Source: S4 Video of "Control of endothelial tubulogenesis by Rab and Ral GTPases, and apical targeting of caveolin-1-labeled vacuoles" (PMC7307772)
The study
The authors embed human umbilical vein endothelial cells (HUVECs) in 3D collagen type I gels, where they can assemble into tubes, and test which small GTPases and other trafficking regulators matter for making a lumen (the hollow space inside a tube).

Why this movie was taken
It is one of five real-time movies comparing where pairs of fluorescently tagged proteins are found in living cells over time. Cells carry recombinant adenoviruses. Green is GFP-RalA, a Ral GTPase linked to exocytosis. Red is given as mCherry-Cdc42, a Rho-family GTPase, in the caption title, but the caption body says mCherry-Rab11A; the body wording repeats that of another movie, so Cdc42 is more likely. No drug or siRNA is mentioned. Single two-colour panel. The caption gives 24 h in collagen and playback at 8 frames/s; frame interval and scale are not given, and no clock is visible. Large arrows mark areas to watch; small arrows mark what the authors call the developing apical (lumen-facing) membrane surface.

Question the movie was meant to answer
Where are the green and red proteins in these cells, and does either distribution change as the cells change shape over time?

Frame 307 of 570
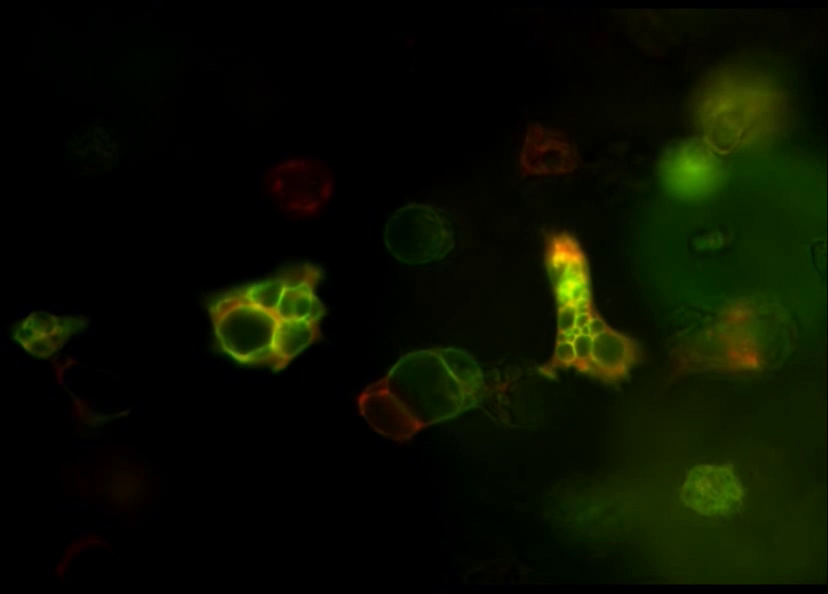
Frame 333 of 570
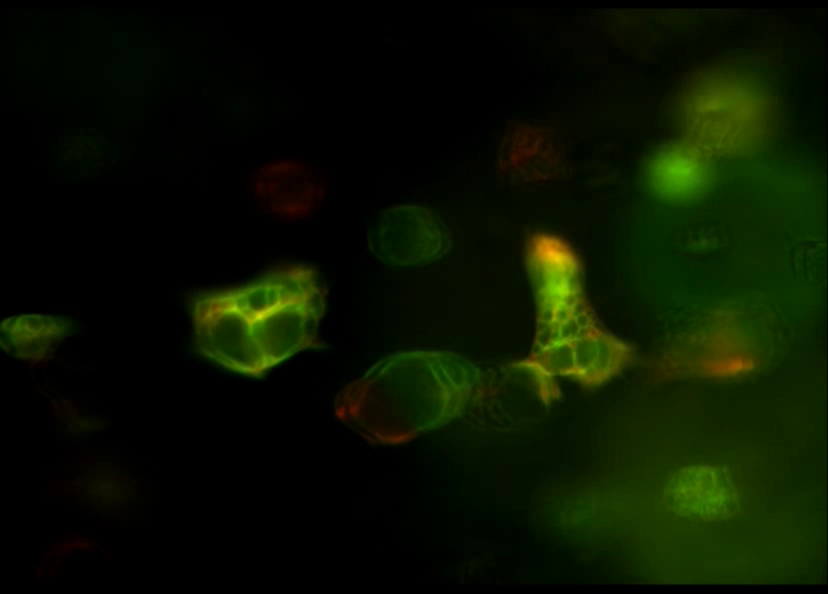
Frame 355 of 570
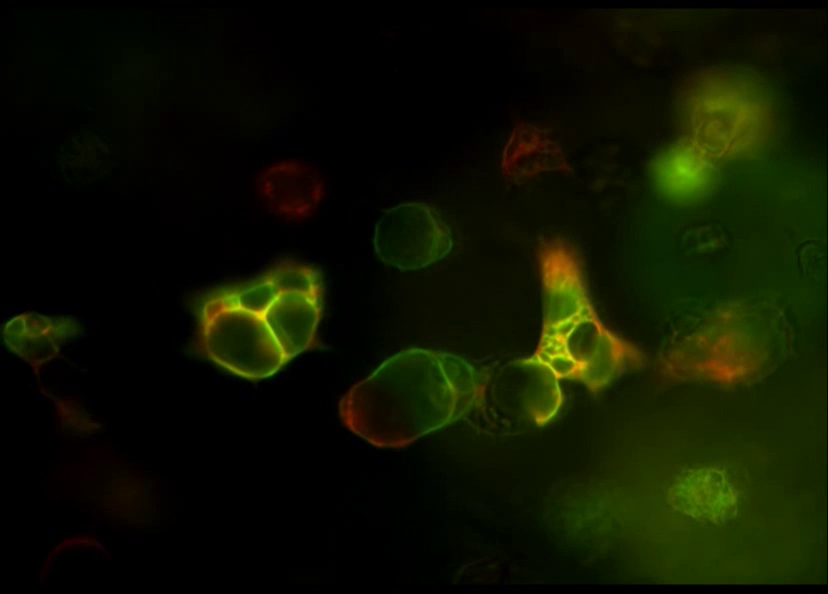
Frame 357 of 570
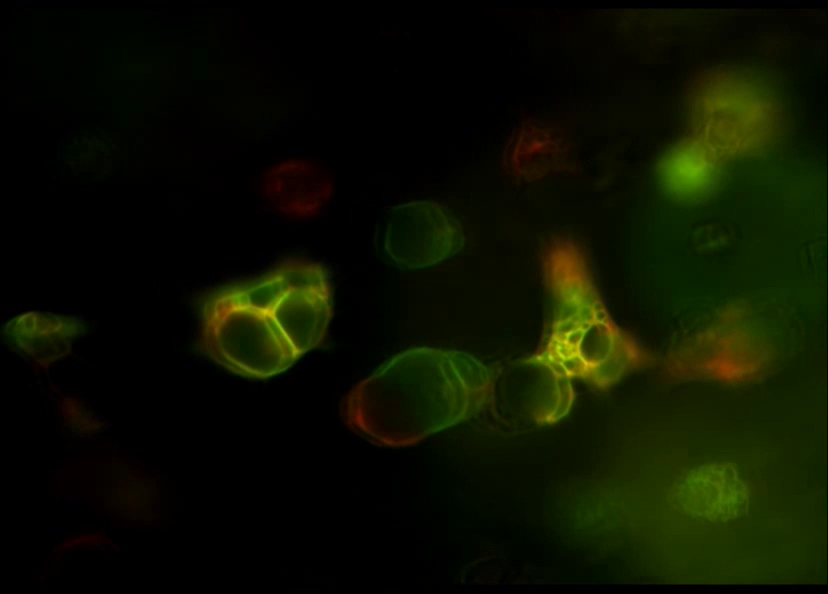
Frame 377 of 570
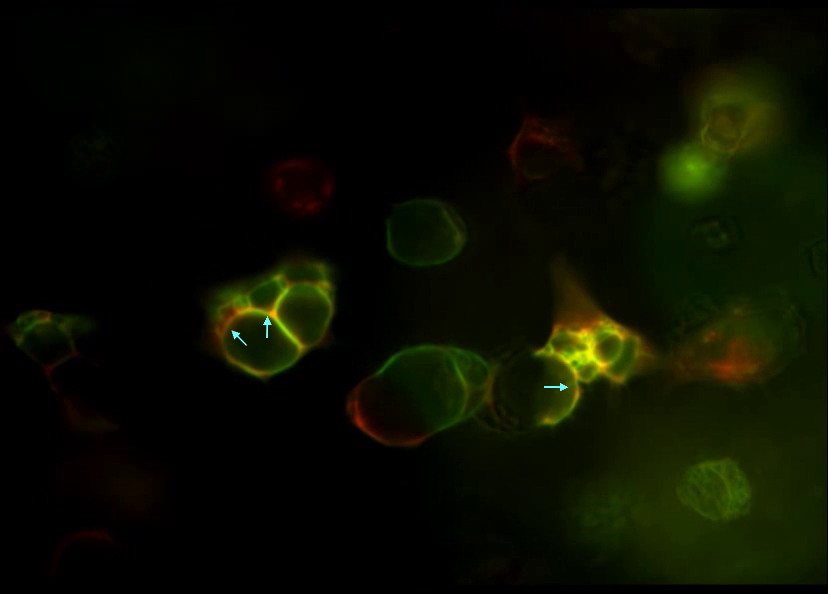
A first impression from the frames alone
An invasive process seems to become a lumen-facing surface. Frames: a short spiky process lengthens with mCherry visible at its tip (325-341), then broadens into a smooth RalA-rich crescent around a round dark space (355-358). The authors' small arrow marks it as developing apical membrane by 374. Inference: the membrane that probed outward may be remodelled, or new membrane delivered, so that an outer process becomes apical without first arising from this cell's own vacuoles. This differs from the vacuole-fusion route.

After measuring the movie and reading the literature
A cell wraps around its neighbour's hollow bulge
In one event, a bright blood-vessel cell reached a dim neighbour that already held a large round hollow and spread a thin arm along that bulge; whether the arm really came to face the hollow space was not tested.

The tests that would settle this claim are absent: no apical, junction or separate-cell marker and no z-stack. What follows is one event in one cell.

The first reader saw a spiky process become a smooth crescent around a dark space. The process and crescent are real, but the space has an earlier history. The dim neighbour already holds a large round hollow by about frame 230-240. The bright cell elongates, touches it by about frame 294-301, and sends a forked process along its side. By frames 351-362 the process is a smooth arc. After correcting for stage movement, the arc matches the neighbour's earlier outline at 0-15 degrees but lies up to 8 pixels inside it lower down. It therefore follows the bulge, but whether it sits on the outer surface throughout is unproven.

The field jumps sideways by about 8-11 pixels around frames 324, 332, 348 and 356, and blended frames create false double arcs. These exaggerate the suddenness but do not create the arc, which grows between jumps and lasts to the end. Red is not confined to the tip, and green is not selectively raised in the arc.

The authors' arrow, present by frame 360, calls the arc developing apical membrane. That is a label, not a marker. The arc's collagen side later carries spikes, as a basal face would. Its inner side may meet the lumen or only the neighbour's wall. Partitions may open here: the wall facing the left pair fades over frames 524-534 while four control structures stay sharp, although local tilt is possible. That is a different wall from the one under the crescent.

The full sequence repeats in 0 of 4 other movies. S3 has a partial resemblance, while in S5 contact yields a flat partition and no wrapping. In this movie the left cell also reaches a hollow neighbour without forming a crescent by the end. The behaviour is thus not shown to be general.

The paper shows RalA on vacuoles and apical membrane, pictures touching vacuolated cells and multicellular lumens, and draws a single-cell route. The nearest opened paper, from the same laboratory, reports cells moving together into multicellular tubes; zebrafish work shows filopodial contacts maturing into apical pockets. What remains new is the detailed wrapping step in one event. Ordinary multicellular assembly is the best reading.

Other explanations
1. The crescent is only a cell-cell contact, with no apical identity. For: no marker separates the two membranes; flat contacts form in S5. Against: only the authors' arrow. About 0.5; it shares the wrapping geometry and differs in polarity.
2. The labelled process inflated its own vacuole. For: this cell makes many vacuoles, and the crescent lies partly inside the earlier outline. Against: the hollow is visible in the neighbour from about frame 230, and its far side persists. About 0.07.
3. Stage or focus artefact. For: real jumps and ghosts. Against: growth between jumps and persistence to the end. Under 0.05 for the event; the abruptness and double arcs are artefact.
4. Apical membrane delivered to the contact from the cell's own vacuoles, as in the paper. For: vacuoles lie beside the crescent base. Against: none was seen to empty into the space. About 0.2, compatible with wrapping.

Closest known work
Nearest: PMC4728208 (passages opened), same laboratory and 3D collagen system: endothelial cells move towards each other and form multicellular tubes with lumens. Left as new: only the detailed step, one cell's process spreading along another's pre-existing hollow bulge, in 1 event.
PMC8380458 (passages opened): zebrafish tip cells touch by filopodia and form a junctional ring around apical membrane and a luminal pocket. Same: an exploratory process leads to a lumen-facing contact. Differs: new pocket between sprouts, in vivo, with markers.
PMC5598984 (passages opened): Src-labelled vacuoles and multicellular lumens; no wrapping described in the passages.
PMC6557217 (abstract only): contacting filopodia enclose spaces that coalesce in CNS capillaries.
PMC3899873 (abstract only): model of vacuolation and cell repulsion.

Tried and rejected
Circle fits failed after frame 358 (residual 6-13 px; rays hit the cell body and arrow), not used. Unregistered polar distances were contaminated by the cell body, not used, and replaced by registered profiles that fit less well in the lower half. The double arc as two membranes: rejected as blended frames at stage jumps. A specially red tip: not supported. A second wrapping in this movie: the left arrowed cell has reached the green ball by the end through a broad faint sheet, but no crescent is seen around it. S5 as a repeat: rejected, flat partition. Loss of the partition at 524-534 as a global focus change: not supported by four controls, local tilt or movement not excluded.

